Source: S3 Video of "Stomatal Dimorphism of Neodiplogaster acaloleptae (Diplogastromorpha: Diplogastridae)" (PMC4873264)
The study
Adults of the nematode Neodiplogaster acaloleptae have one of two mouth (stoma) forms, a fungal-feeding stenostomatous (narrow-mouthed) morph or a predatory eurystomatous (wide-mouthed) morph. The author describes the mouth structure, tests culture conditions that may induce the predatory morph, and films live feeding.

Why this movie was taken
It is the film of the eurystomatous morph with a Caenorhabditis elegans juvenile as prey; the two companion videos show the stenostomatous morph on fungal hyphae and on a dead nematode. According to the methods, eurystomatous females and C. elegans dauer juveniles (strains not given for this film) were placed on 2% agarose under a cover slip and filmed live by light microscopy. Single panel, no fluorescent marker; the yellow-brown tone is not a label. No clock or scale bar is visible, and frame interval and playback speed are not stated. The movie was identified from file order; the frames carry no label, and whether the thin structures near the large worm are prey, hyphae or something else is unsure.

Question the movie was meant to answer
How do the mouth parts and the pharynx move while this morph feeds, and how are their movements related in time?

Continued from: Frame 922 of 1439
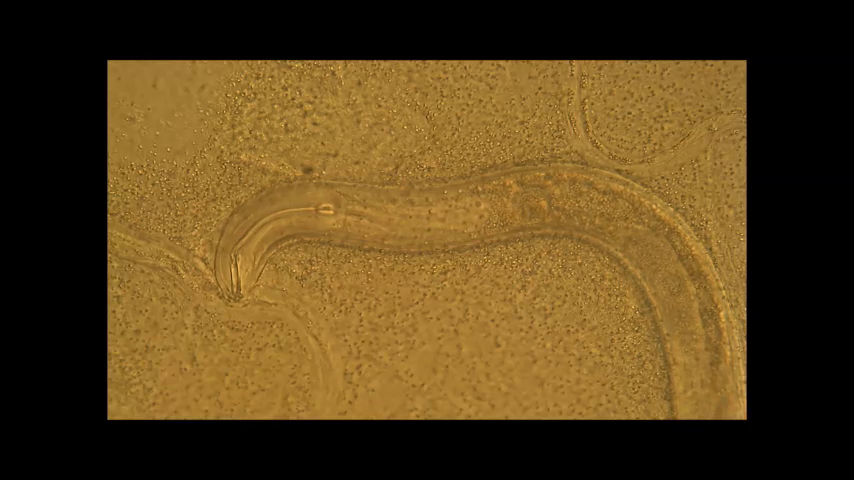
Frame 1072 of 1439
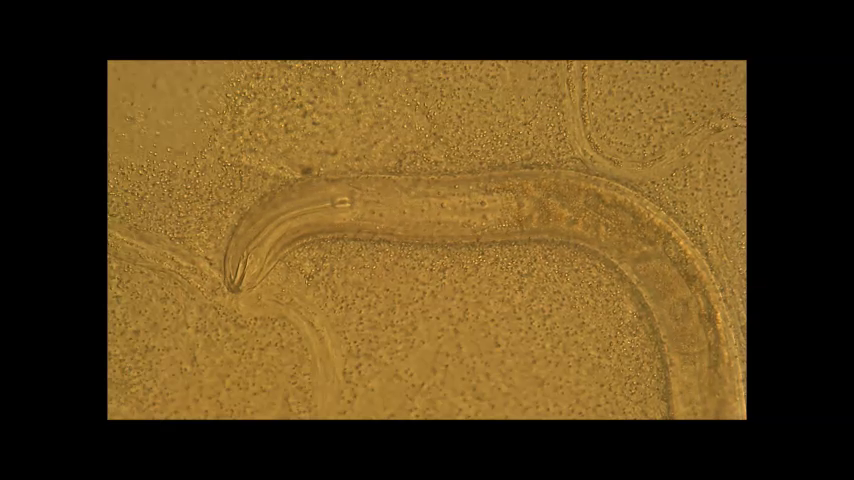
The worm settles its mouth in the bend of the slender structure and resumes pumping. The lips first sweep sideways along the structure by nearly half a neck width as the neck uncurls, then push deeper, and the forward drive dies away. From about frame 967 the bulb chamber swells and narrows repeatedly, typically six to twelve frames apart, and the corpus lumen splits open with it. The stoma base changes in the same sampled frames, so stoma and pharynx act together at this resolution; which part of that change is tooth movement cannot be told. Pumping therefore returns once crawling has slowed and the lips are lodged, as expected if contact or settling promotes intake.

The worm keeps pumping when it then reverses, slowly and then faster, drawing the bulb back by over half a neck width with the front of the intestine while the lips curl back in and the trunk straightens. Body-wall and pharyngeal muscle thus run independently here. The earlier easy slide argues against a firm grip, so my last note's lean toward prey was too strong.

The structure crumples around the lips during contact, then softens as they withdraw, without a visible wound, fragment or clear stream of contents.

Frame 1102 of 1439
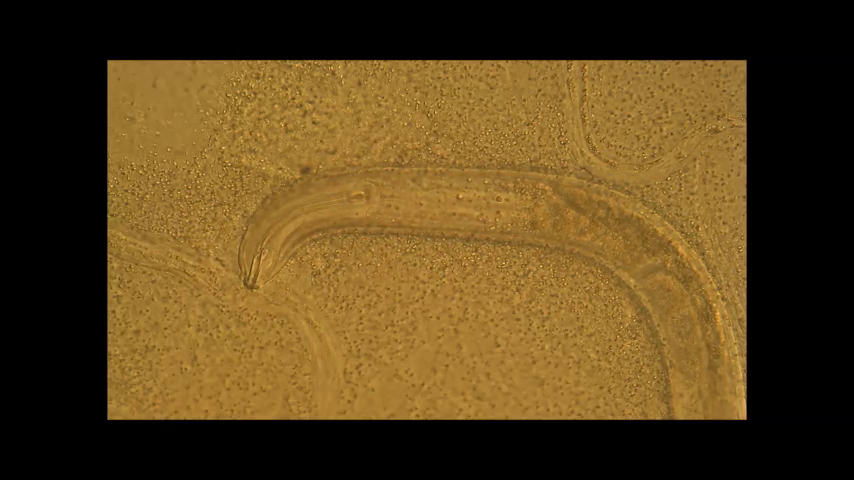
The worm completes its reversal and nearly halts with its lips still beside the slender structure, pumping all the while. The bulb chamber dilates about four times in these 30 frames, and the double corpus lumen opens and closes with it. The stoma base shifts in the same moments, while the rods settle from a wide fan to a narrower pair over the whole interval, which head rotation could explain.

The median bulb slips back by about a quarter of a neck width, almost all of it early, while the lips follow more slowly and also settle. Body-wall muscle farther back is thus probably pulling the trunk, with the head trailing against drag or adhesion. The stretch behind the pharynx also straightens from a gentle wave, as expected when that bend relaxes or passes on.

The granular intestine slides back with the body wall, as does the rounded end of a paler organ pressed against it, probably part of this female's gonad. This shared motion fits whole-body movement rather than gut transport, so whatever the pumps take in is not seen arriving.

The structure stays drawn toward the lips without a visible wound, consistent with a meniscus as well as a pliable body.

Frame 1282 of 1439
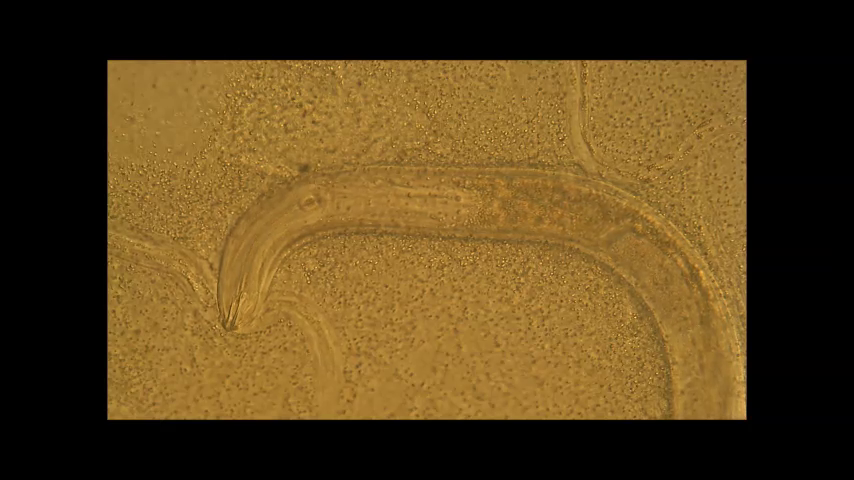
The worm drives its whole body forward again, pushing its mouth deeper into the bend, and pumps throughout. After an initial standstill, the lips, median bulb, intestine and rounded end of the probable gonad all advance, quickly at first and then slowing; the bulb covers about two-thirds of a neck width. Trunk body-wall muscle probably supplies this push. The lips then curl inward as the bulb slows, and finally swing outward while it barely moves, which suggests separate neck bending.

The bulb chamber dilates for a sampled moment or two every nine to fifteen frames, most clearly around 1210, 1219, 1249 and 1264, and narrows between. The stoma base changes in the same frames. The dilations fall on the advance, the inward curl and the outward swing alike, so the pump rhythm is not set by head posture. The slower fanning of the stoma walls could be tooth opening or axial rotation.

The bend wraps around the head without a visible wound or a stream of contents, so steady pumping does not by itself show that prey is being emptied. The paler posterior pharynx comes into focus ahead of the intestine and moves with it.

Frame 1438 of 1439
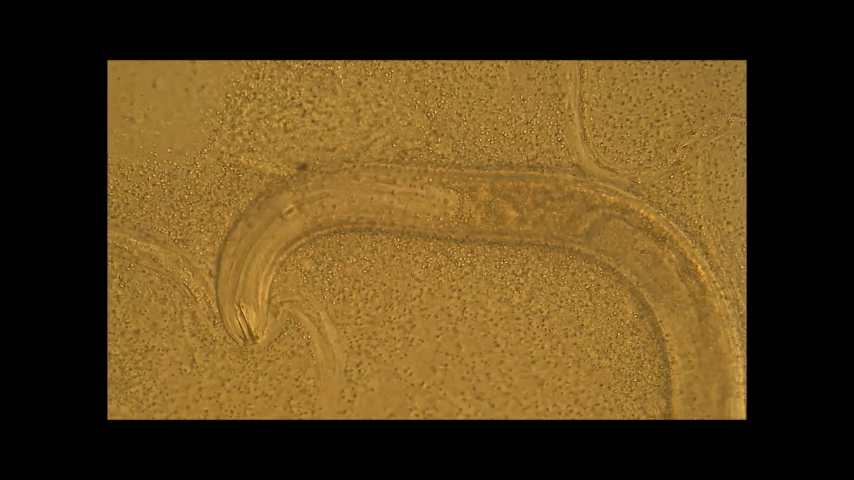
The worm keeps pumping while it nods its head inside the bend of the slender structure and its trunk creeps forward. The lips swing outward and curl inward about three times, each by up to half a neck width, ending in the deepest curl. Meanwhile the median bulb, intestine and probable gonad advance by roughly a third of a neck width, mostly during the first inward curl. Alternating neck body-wall muscle contraction probably sweeps the mouth, with a weaker trunk push behind it, as in local probing.

The bulb chamber swells briefly and narrows again at least nine times, usually nine to twenty frames apart, though some swellings in the middle are weak. They come with the lips out, turning or curled in, so intake strokes run on their own rhythm. The stoma base moves in the same frames as the bulb, but the thinning and darkening of the stoma walls follows the head swings, and a separate tooth stroke is still not resolved.

The bend stays linked to the inner side of the head through each swing, with no wound or escape movement. The pharynx is clearly working at the target, yet entry of food into the mouth and prey capture remain unshown.

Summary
The predatory-morph *Neodiplogaster* alternates between pumping its pharynx and crawling or probing with a quiet pharynx. Radial muscle widens the bulb chamber and opens the cuticle-lined corpus lumen for a moment at a time. Trunk and neck body-wall muscle separately shove, retract and swing the mouth.

At first the worm pumps with its lips at a bend in a slender structure, about once every nine frames. Granules inside that structure slide toward the mouth by more than one neck width in two surges (about frames 10-48 and 91-160). It withdraws by frame 301 but pumps on in open film until about frame 514. The pharynx then falls silent while the worm makes one continuous forward run (562-589), sweeps, reverses, nods and pushes back (655-922); one probable pump occurs near 745. Once the lips are lodged again, pumping resumes from about frame 967 and lasts to the end, through a retreat, a deeper push and more nodding.

The structure shows no wound or movement of its own in its walls. The early granule movement suits prey contents drawn by suction, but prey sliding as a whole or liquid flow along a track could also do it. Later pumping brings no comparable stream, and food is never seen entering the mouth.

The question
The movie answers the pharynx half well and the mouth half in part. Bulb dilations last one or two sampled moments and are usually six to fifteen frames apart, sometimes longer. They are brief and unrelated to body speed, so focus drift and rotation do not explain them. The stoma base changes in the same frames as the bulb, and no such coupling appears in the silent period. Stoma base and pharynx therefore move together to within about three frames. This resembles *Pristionchus pacificus*, where pump and tooth strokes run 1:1 during predation (PMC5677172). Here the tooth cannot be separated from opening of the adjoining corpus, so tooth-pump order is unresolved. Slower fanning and thinning of the stoma walls follows head posture. Real rates cannot be given because the frame interval is unknown.

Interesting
1. Pumping stops about 45 frames before the forward run and returns after the second push has slowed with the lips lodged (frames 514, 562, 967). The worm may switch between intake and search states, perhaps under serotonin or lip touch. Confidence is high for the silent period, low for its cause. Film more bouts at known frame rate, with serotonin or lip-neuron ablation.

2. Granules flow toward the mouth only early, and pumps continue while the flow pauses (frames 49-82). Suction alone may not set the flow; blockage or prey sliding could. Confidence is high for the movement, low for ingestion. Repeat with fluorescent prey and, separately, with an empty track.

3. The corpus lumen becomes wavy during some head movements and smooths during pushes (frames 862-904), while the pharynx is silent. The lining may have slack that lets the neck bend without stretching it. Confidence is moderate for the shape change, low for the cause. Track lumen length against neck curvature.

